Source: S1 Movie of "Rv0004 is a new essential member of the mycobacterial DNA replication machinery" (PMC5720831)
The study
The authors ask what the little-studied protein DciA does in mycobacteria. They use Mycobacterium smegmatis whose own dciA gene is deleted and replaced by the Mycobacterium tuberculosis copy, which is expressed only when the drug anhydrotetracycline (ATc) is present (strain Tet-DciA). They compare cells with and without ATc.

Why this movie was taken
It is the control, with ATc present overnight before imaging and throughout, so dciA stays on. A companion movie shows cells without ATc. Live cells grow in a round viewing chamber (60 µm across, 0.8-0.9 µm high) of a microfluidic device, with medium flowing past at 37°C. The single grey panel shows fluorescence of FM4-64, a membrane dye in the medium used to stain septal membranes (a septum is the wall that forms between daughter cells). Widefield microscopy, one image every 15 min; the printed clock runs from 0 to 29 h. Scale bar 25 µm.

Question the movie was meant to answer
How do individual cells grow and divide over time when dciA is expressed, and how much do they vary in size and fate?

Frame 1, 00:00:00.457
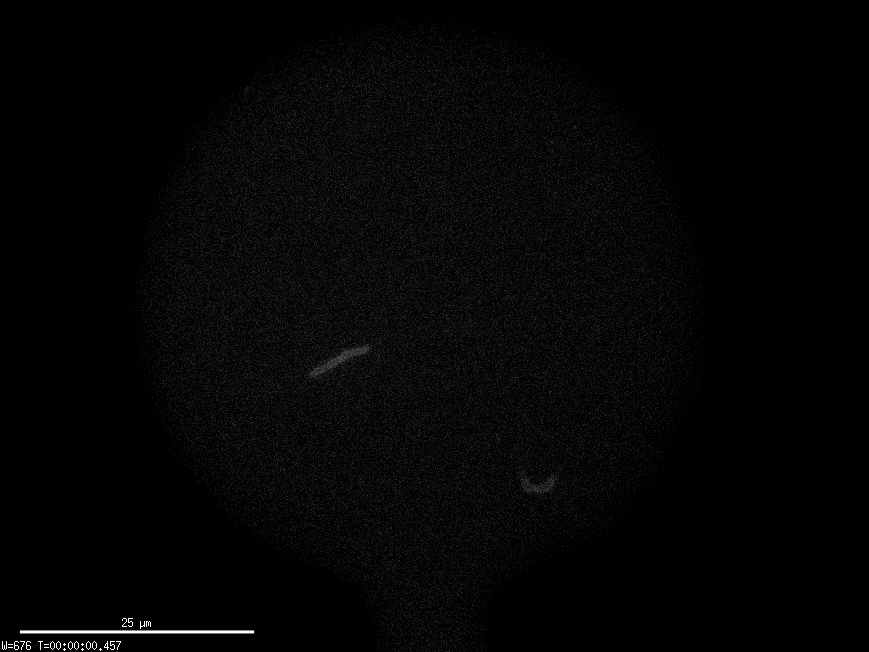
Two founder cells of *Mycobacterium smegmatis* are about to seed a microcolony in a nearly empty chamber. It is shallow enough to hold rods in roughly one layer, while flowing medium supplies nutrients, ATc and FM4-64. In other work, mycobacteria insert new wall near their poles, often more at the old pole, rather than along the sidewall. They divide by building a septum that can lie off-centre, so sister cells often differ in length and growth. Doubling typically takes about 3 h in rich medium at 37°C.

Division must also wait for a copied chromosome. Work in other bacteria implicates DciA in loading or operating the replicative helicase DnaB, so losing it should stall replication. Here ATc keeps the *M. tuberculosis* dciA on, and the movie tests whether that supports sustained growth and division, and sets the baseline spread in cell size and fate.

One founder is a slightly bent rod about 7 µm long; the other, about 5 µm along its arc, is sharply curved, so the two already differ. FM4-64 stains both envelopes faintly, probably because dye has only begun to accumulate. Neither shows a clear septal band, but at this signal a septum could be missed, and one frame cannot show whether they are growing.

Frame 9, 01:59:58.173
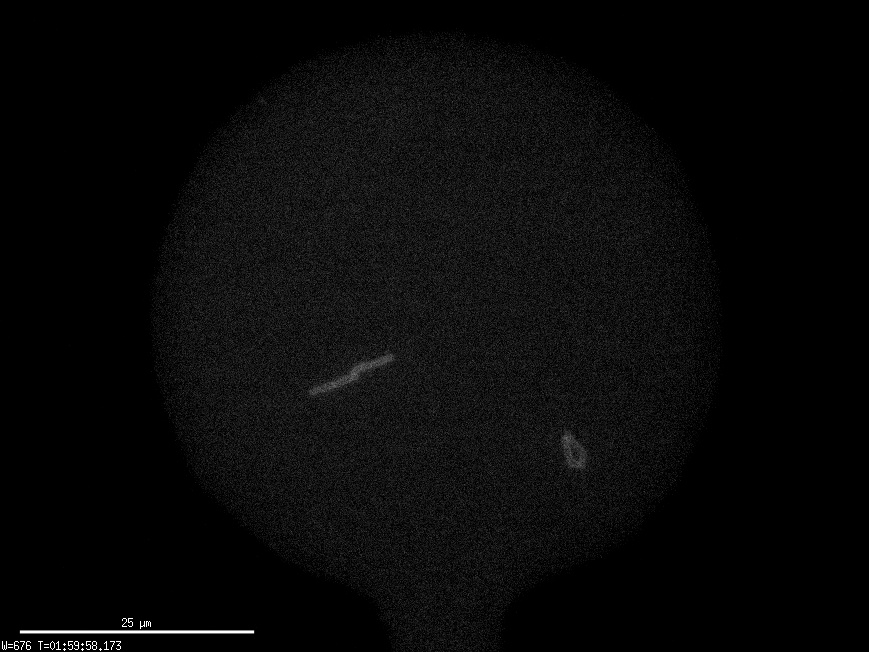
Both founders are elongating, so the cells are building wall with *M. tuberculosis* DciA supplied. The straighter rod goes from about 7 to 10 µm in 2 h, which extrapolates to a length doubling of roughly 4 h. Its arms on both sides of the original bend lengthen, as expected if new wall is added near the poles while the older wall between keeps its bend.

That bend sharpens into a step-like offset from about 1:30, with unequal arms of about 5 and 4 µm. The rod is probably dividing there: in other work, mycobacterial daughters often separate by a sudden snap at the septum that leaves them joined by a hinge (PMC4999543). No bright FM4-64 band is resolved, however, so flexing without separation remains possible.

The curved founder rocks to and fro by tens of degrees and shifts by about 2 µm until about 1:15, so it is probably loose in the flow rather than crawling, then it settles. Its arms lengthen and its tips converge, until its outline resembles a closed loop of 7–8 µm along the arc. This is probably one stiff, curved cell growing at its ends; apparent tip contact does not show fusion or division.

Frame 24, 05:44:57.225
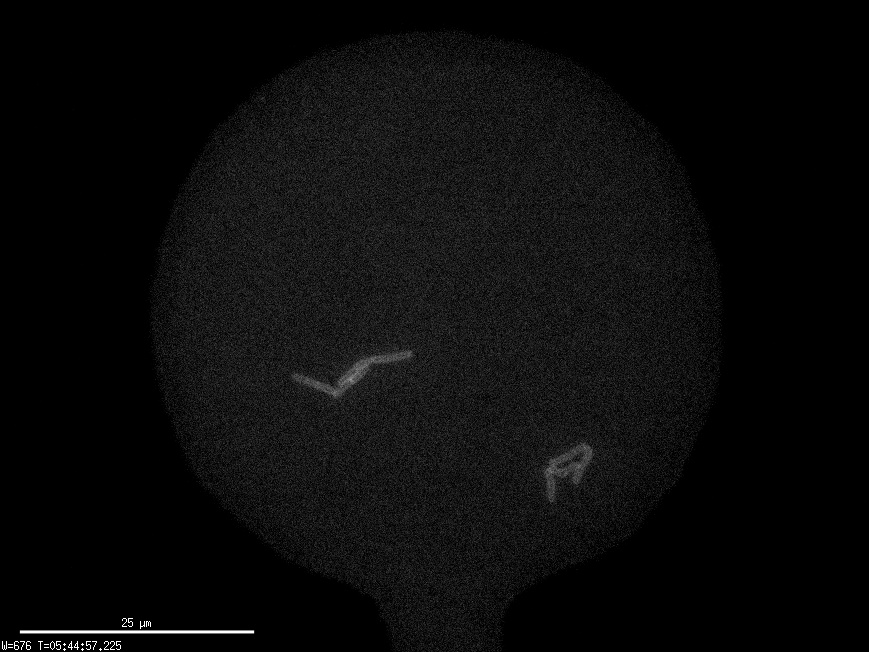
The straighter founder has divided, and its two daughters are already completing septa of their own. The step-like offset of the earlier note becomes a side-by-side overlap by about 3:15, and by the current frame it is over 4 µm long. A flexed single cell would not produce two adjoining envelopes, whereas new ends growing past each other would. Total length has gone from about 10 to 20 µm, a doubling in under 4 h, so growth with DciA supplied is sustained.

An FM4-64 focus, about 1.4 times as bright as the rest of the rod, crosses the middle of each daughter at 2:30; neither was there at 1:15. One daughter kinks at its focus by 3:00, the other bends more gradually near its own from about 4:15. These foci were therefore probably septa, and the kinks staggered divisions in which one side of the old wall gave way.

The curved founder follows the same course. A new tip juts from its rounded end by about 3:00, so it had probably already divided, and by 3:15 a focus about 1.5–1.7 times as bright as the rod lies midway along each side of the loop. From 4:15 to 5:00 the outline opens into a branched shape with several projecting poles.

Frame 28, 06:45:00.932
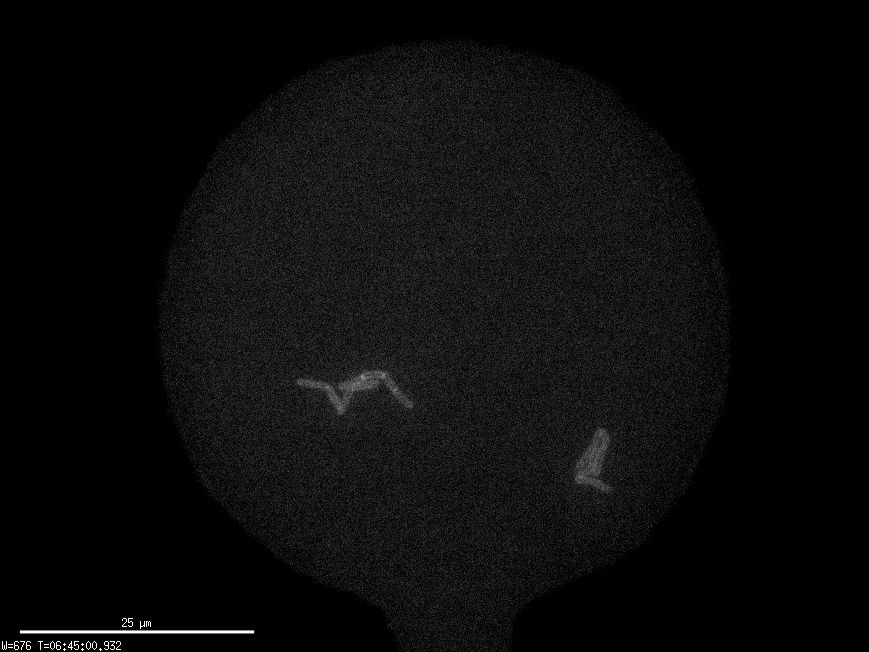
The straighter founder's descendants are now in a second round of division. In one outer arm an FM4-64 focus stands mid-length at 6:00 and 6:15, about 1.3 times as bright as the rod and 2.9 µm from its tip, and at 6:30 the arm is sharply bent at that spot. A septum whose wall gives way on one side fits this well. This arm was set free by the kink at 3:00, so about 3.5 h separate its two divisions, close to the 3.6 h average reported for *M. smegmatis* (PMC6978421). The older kink beside it tightens into a V.

The opposite outer arm pivots by roughly 30° between 6:15 and 6:30 and folds further by 6:45, too abrupt for growth alone to reshape an intact rod. Daughters hinged at one side, perhaps swung by the flow, explain it better. Other foci lie along that branch, one about 2 µm out from the joint by 6:30, and are probably further septa. A formerly adjoining pole splays free by 6:15, confirming that the overlap contained separate cells.

The curved founder's descendants fold into a side-by-side bundle, probably still attached at hinges. A protruding cell stays near 3 µm, so growth there is unclear.

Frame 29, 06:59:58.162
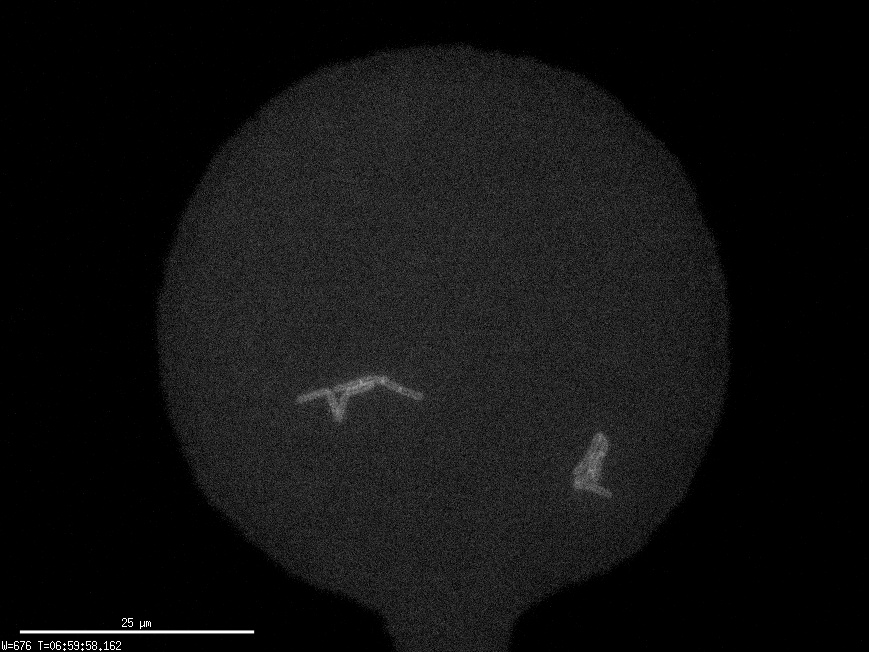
The straighter founder's descendants still behave as separate rods joined at flexible corners. Both outer cells rotate by roughly 25° about their joints while staying nearly straight themselves: one arm swings from slightly raised to lowered, and the branch that had folded by 6:45 opens out again. The V between them closes a little more. A swing that reverses within 15 min fits daughters held by a remnant of old wall after septum splitting, moved by flow or by their growing neighbours. It also means that the angle alone cannot time a division.

A faint FM4-64 focus appears to keep its place in the reopened arm, about 2 µm from the joint. It therefore probably belongs to that cell, making it a better septum candidate than a chance overlap, though no full band is resolved.

The curved founder's bundle fans open slightly at its base, perhaps as cells grow past each other. Growth over 15 min is too small to measure reliably.

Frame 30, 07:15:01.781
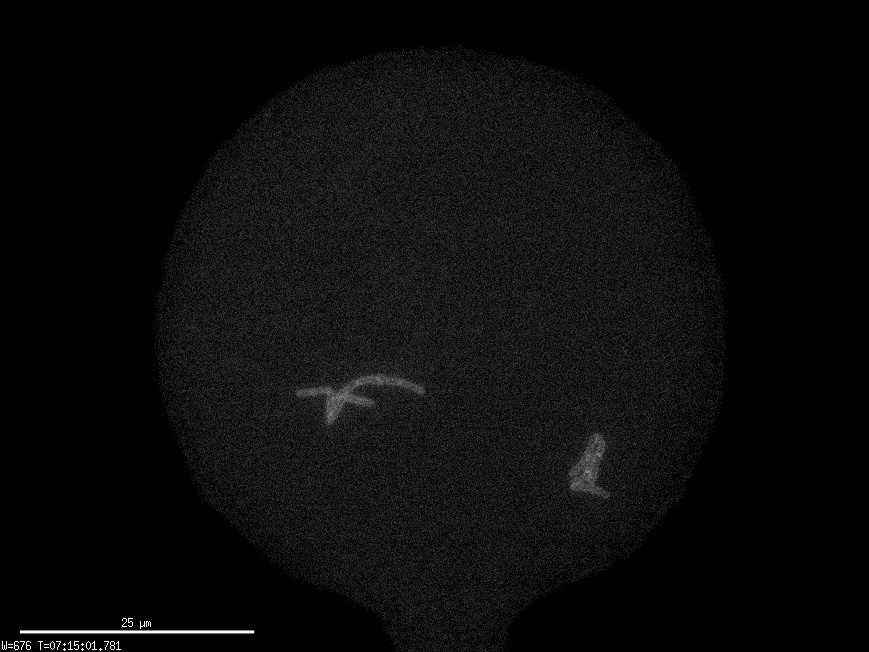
The straighter founder's descendants peel apart along the flank where they had lain side by side. One cell swings out of the overlap by about 30°, exposing a free pole and about 3 µm of its length, while the rest of the cluster stays together. This is further evidence that the overlap held separate cells with only weak lateral adhesion. Growth in a crowded, partly joined cluster probably builds up a push that is released suddenly, perhaps with help from flow; the exposed length is not new growth.

The arms of the V close together, and the opposite branch now runs into its neighbour as a smooth arc. That weakens my reading of its corner as a freely hinged division site: an intact, flexible rod is also possible. An FM4-64 spot remains near the former corner. The focus farther along the arm is fainter, about 1.3 times the rod's brightness, but still in place a little over 2 µm from that corner, so it remains a septum candidate.

The curved founder's bundle changes little beyond slight splaying at its base, though bright foci now lie along it, either septa or overlapping envelopes.

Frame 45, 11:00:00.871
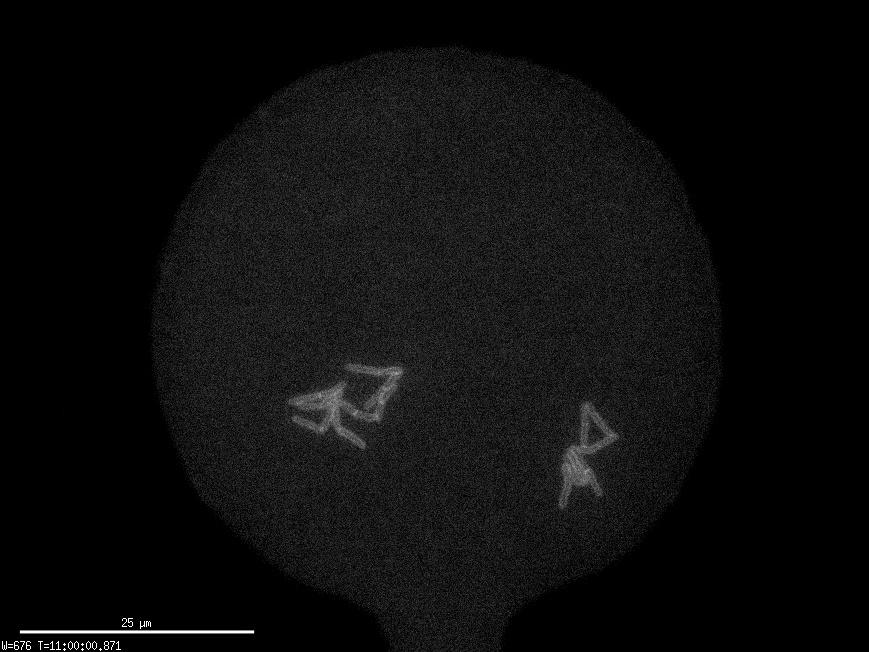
Both founder lineages have gone through more growth and division, so *M. tuberculosis* DciA is supporting repeated cell cycles. The straighter founder's descendants go from roughly 23 to 45 µm of summed length in 3.75 h, though overlap makes that approximate; the doubling time stays near 4 h.

Their smooth arc forms a step by 7:45 at the persistent FM4-64 spot, and a side stub there lengthens to 9:00, probably a new pole growing past its sister. This restores my hinged-division reading. The fainter focus farther out also becomes a bend by 8:00, so both marked septa, and the arm folds into an angular loop. Another focus, about 1.5 times as bright as its rod, crosses one side of the loop from 9:45 to 10:30. At 11:00 that side has swung free of the cluster and is bent at the same place, so the nearly 6 µm length is probably two hinged sisters of about 3.4 and 2.4 µm.

The curved founder's bundle opens by 8:15. A focus on its upper side from 7:45 to 8:45 is replaced by a corner at 9:00, the same septum-to-split sequence. Closely packed rods and two legs now lie below, so this lineage is also proliferating.

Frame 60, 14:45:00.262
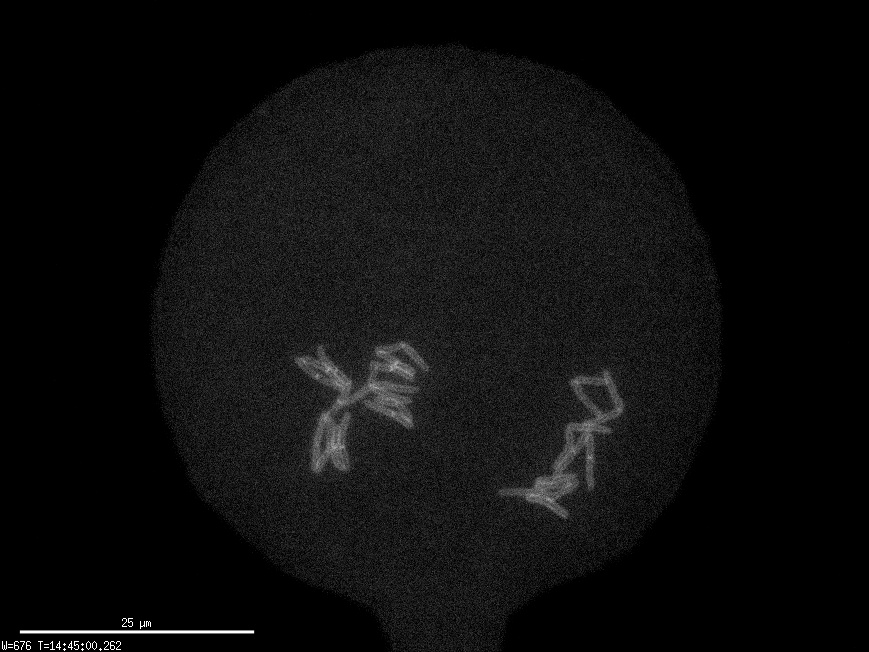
Both lineages are still cycling with *M. tuberculosis* DciA supplied, and several arms pass from septum to separation. In the straighter founder's lineage, the outer of the two hinged sisters swings about its joint through most of a half-turn by 13:00. An FM4-64 focus appears partway along it by 13:15 and is 1.5 times as bright as the rod at 13:30; the rod is bent there by 14:00 and sharply angled by 14:45. The focus was therefore probably a septum whose outer wall split on one side within about 45 min, at this sampling.

Further divisions probably fold the rest of that chain into a zigzag, then into fans of mostly 3–6 µm rods held by a slender bridge. Sisters growing past each other while still hinged would produce this packing.

In the curved founder's lineage, a focus marks the middle of one side of the triangle from 11:15 and of another from 12:00. Corners form at these places by 13:30 and 13:45, so the delay here is nearer 2 h. Its lower bundle then splays, releasing a rod of about 5.5 µm that already carries a focus mid-length. I see no obvious filament or lysed cell, though overlap prevents a full census.

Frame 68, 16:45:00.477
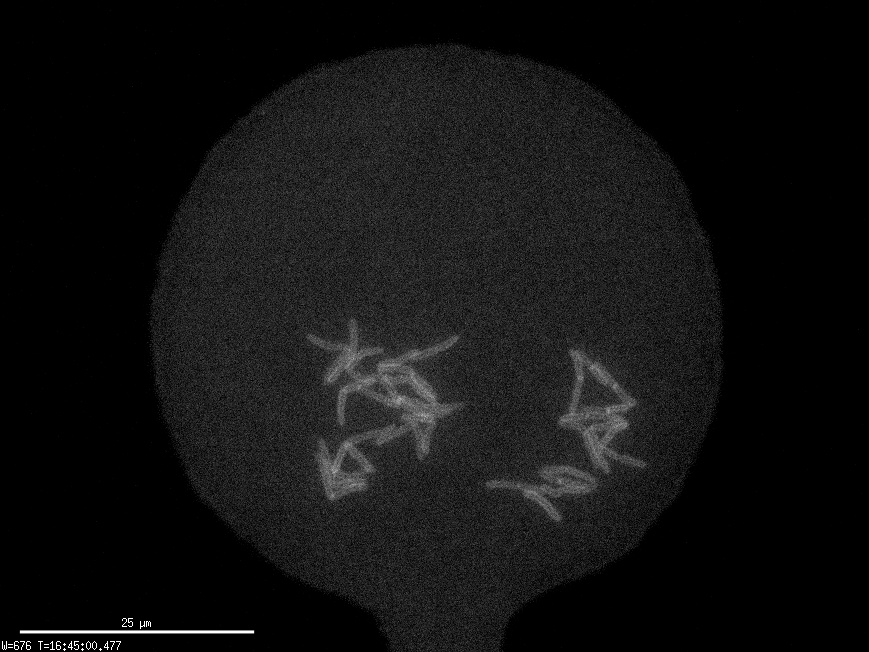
The colonies are now breaking up as well as growing: sister cells still hinged after division are coming apart, probably because continued elongation strains the remnants of wall that join them. In other work, peptidoglycan hydrolases are also needed: *M. smegmatis* depleted of RipA makes septa but stays in branched chains (PMC2262848). Here mechanical stress and enzymes cannot be told apart.

In the straighter founder's lineage, the fans on the slender bridge lose their common hub by 15:30. One then moves away, still tied to the main cluster by a rod-like link. The remaining packs slide into each other and splay, and an outer arm opens from a folded position to point outward by 16:00, so its added reach is mostly unfolding.

The curved founder's lineage keeps its chain until 16:00, then has a clear gap by 16:30, which suggests a joint finally failed. Its upper loop opens into a triangle with sides of about 6–8 µm. FM4-64 spots along the sides suggest septa, so each side is probably more than one cell rather than a filament. One rod of its lower bundle stays near 4.8 µm throughout, although its neighbours should lengthen by about 40% in 2 h, so its growth has probably slowed or stopped. No lysis is apparent.

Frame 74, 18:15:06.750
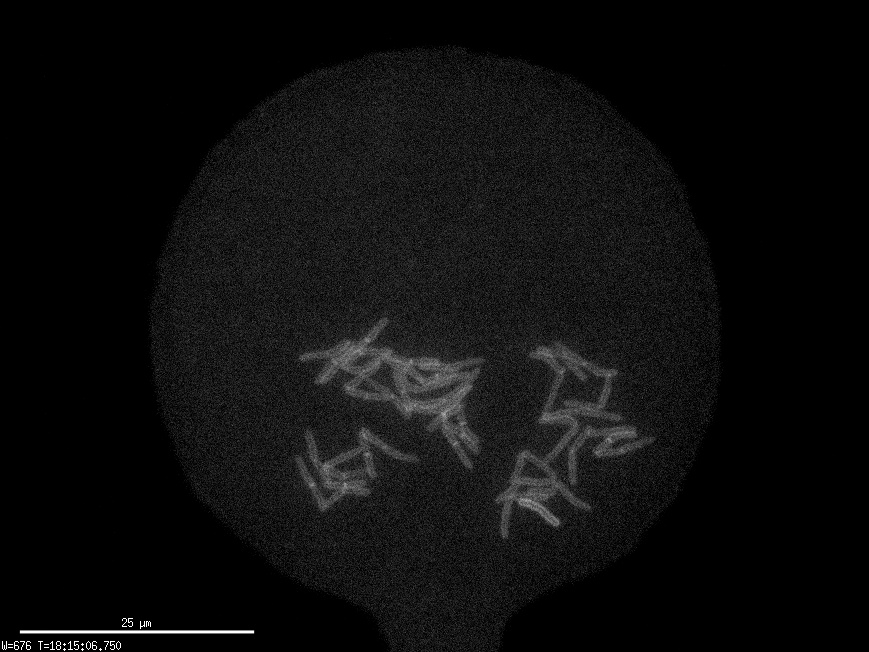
The colonies keep dividing and fragmenting, with sisters separating rather than forming long filaments. In the straighter founder's lineage, the link to the detached fan shows two rods side by side by 16:45 and has parted by 17:15, one rod staying with each group, so their joint probably gave way. An outer arm with an FM4-64 focus at 17:30 folds back onto the main cluster by 18:00, so the pack tightens partly by rotation, not only by growth. At 18:15 foci stand along many rods at once, so a wave of septation is probably under way.

In the curved founder's lineage, the triangle opens into a four-sided chain from 17:00. The new corner near its apex forms close to an earlier FM4-64 spot, supporting the reading of those spots as septa. A leg meets the lower group by about 17:30 but parts by 18:00, so contact did not restore attachment.

The rod of the lower group that had not been lengthening is still about 4.9 µm, and now also becomes bright, from about 1.3 to 1.8 times the typical cell. Its growth stopped well before its staining rose: it was already 4.8 µm long, at ordinary brightness, around 14:00. An altered envelope in an arrested cell is probable; it has not visibly lysed.

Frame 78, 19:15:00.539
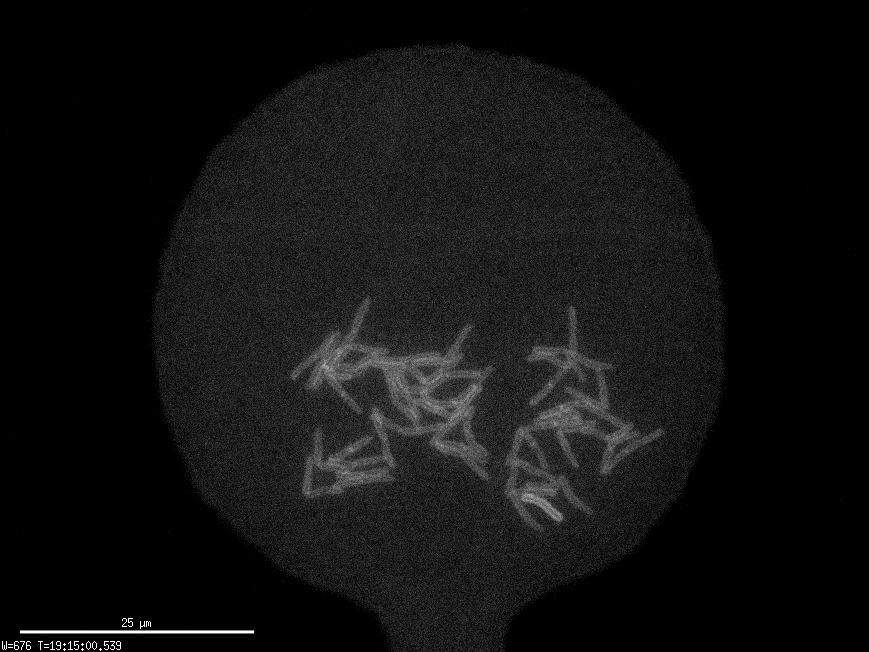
Septa formed in the recent wave are now splitting, and both lineages keep rearranging as joined sisters are pushed apart. In the detached fan of the straighter founder's lineage, an outer rod that carried an FM4-64 focus at 18:15 is sharply cornered at that point by 18:30. An outer V of the main cluster unfolds by 19:00 and briefly bridges to the fan. The bridging rod's end is free again by 19:15, while the fan's arm lies against the cluster's lower edge, so this is probably contact without reattachment.

In the curved founder's lineage, the four-sided chain gives way at a lower corner between 18:45 and 19:00, leaving one side as a free-ended rod, so a remnant wall joint probably failed. A rod near the top of that chain swings from lying along it to nearly upright, and by 19:15 a packed pair farther down has opened into a V.

The bright rod stays about 4.9 µm long and near 1.9 times the typical cell's brightness while its neighbours move, making overlap a less likely explanation. FM4-64 outlines its edges, so its envelope probably takes up more dye and its growth is arrested; death remains unproven.

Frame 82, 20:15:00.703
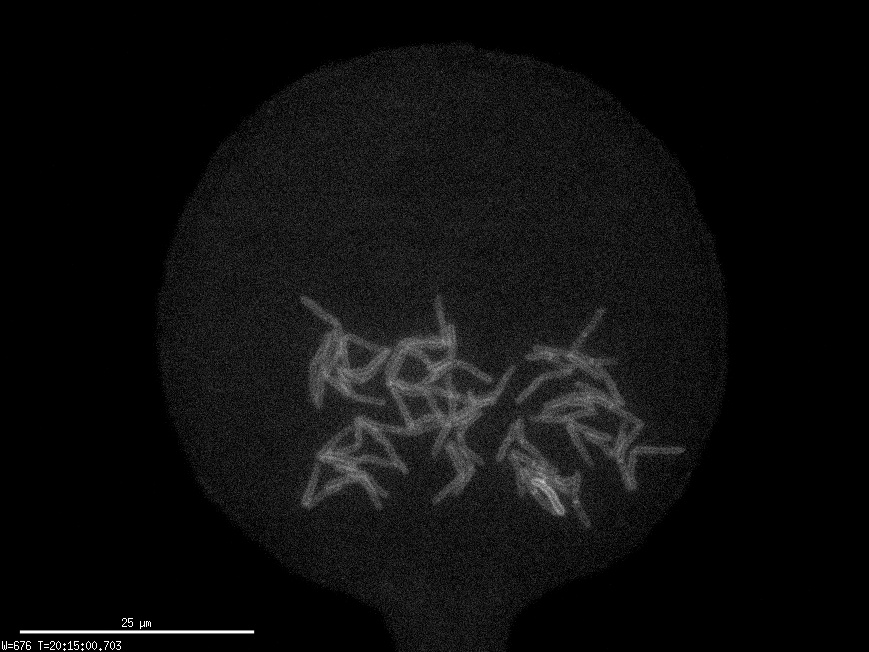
Joints between sisters keep failing while most cells go on growing. In the straighter founder's lineage, the outlying pack separates from the main cluster between 19:45 and 20:00, and a corner of the lower fan opens, freeing one arm's end. Elongation probably strained the remaining wall links. Contact between the fan and the main cluster lasts the hour as both shift, so a surviving link is more plausible than I suggested. An outer arm swings through a wide angle from 19:45, so it is probably still hinged.

In the curved founder's lineage, the lower group draws together and pulls away from the upper cells by 20:15. An FM4-64 focus on its slender leg at 20:00 and 20:15 is a new septum candidate.

The bright rod rotates but stays about 4.8 µm, while an upper arm of that lineage goes from roughly 4.6 to 5.6 µm, near the colony's 4 h doubling rate. This strengthens the case for growth arrest in one cell, despite DciA induction and shared medium; its cause and viability remain unknown.

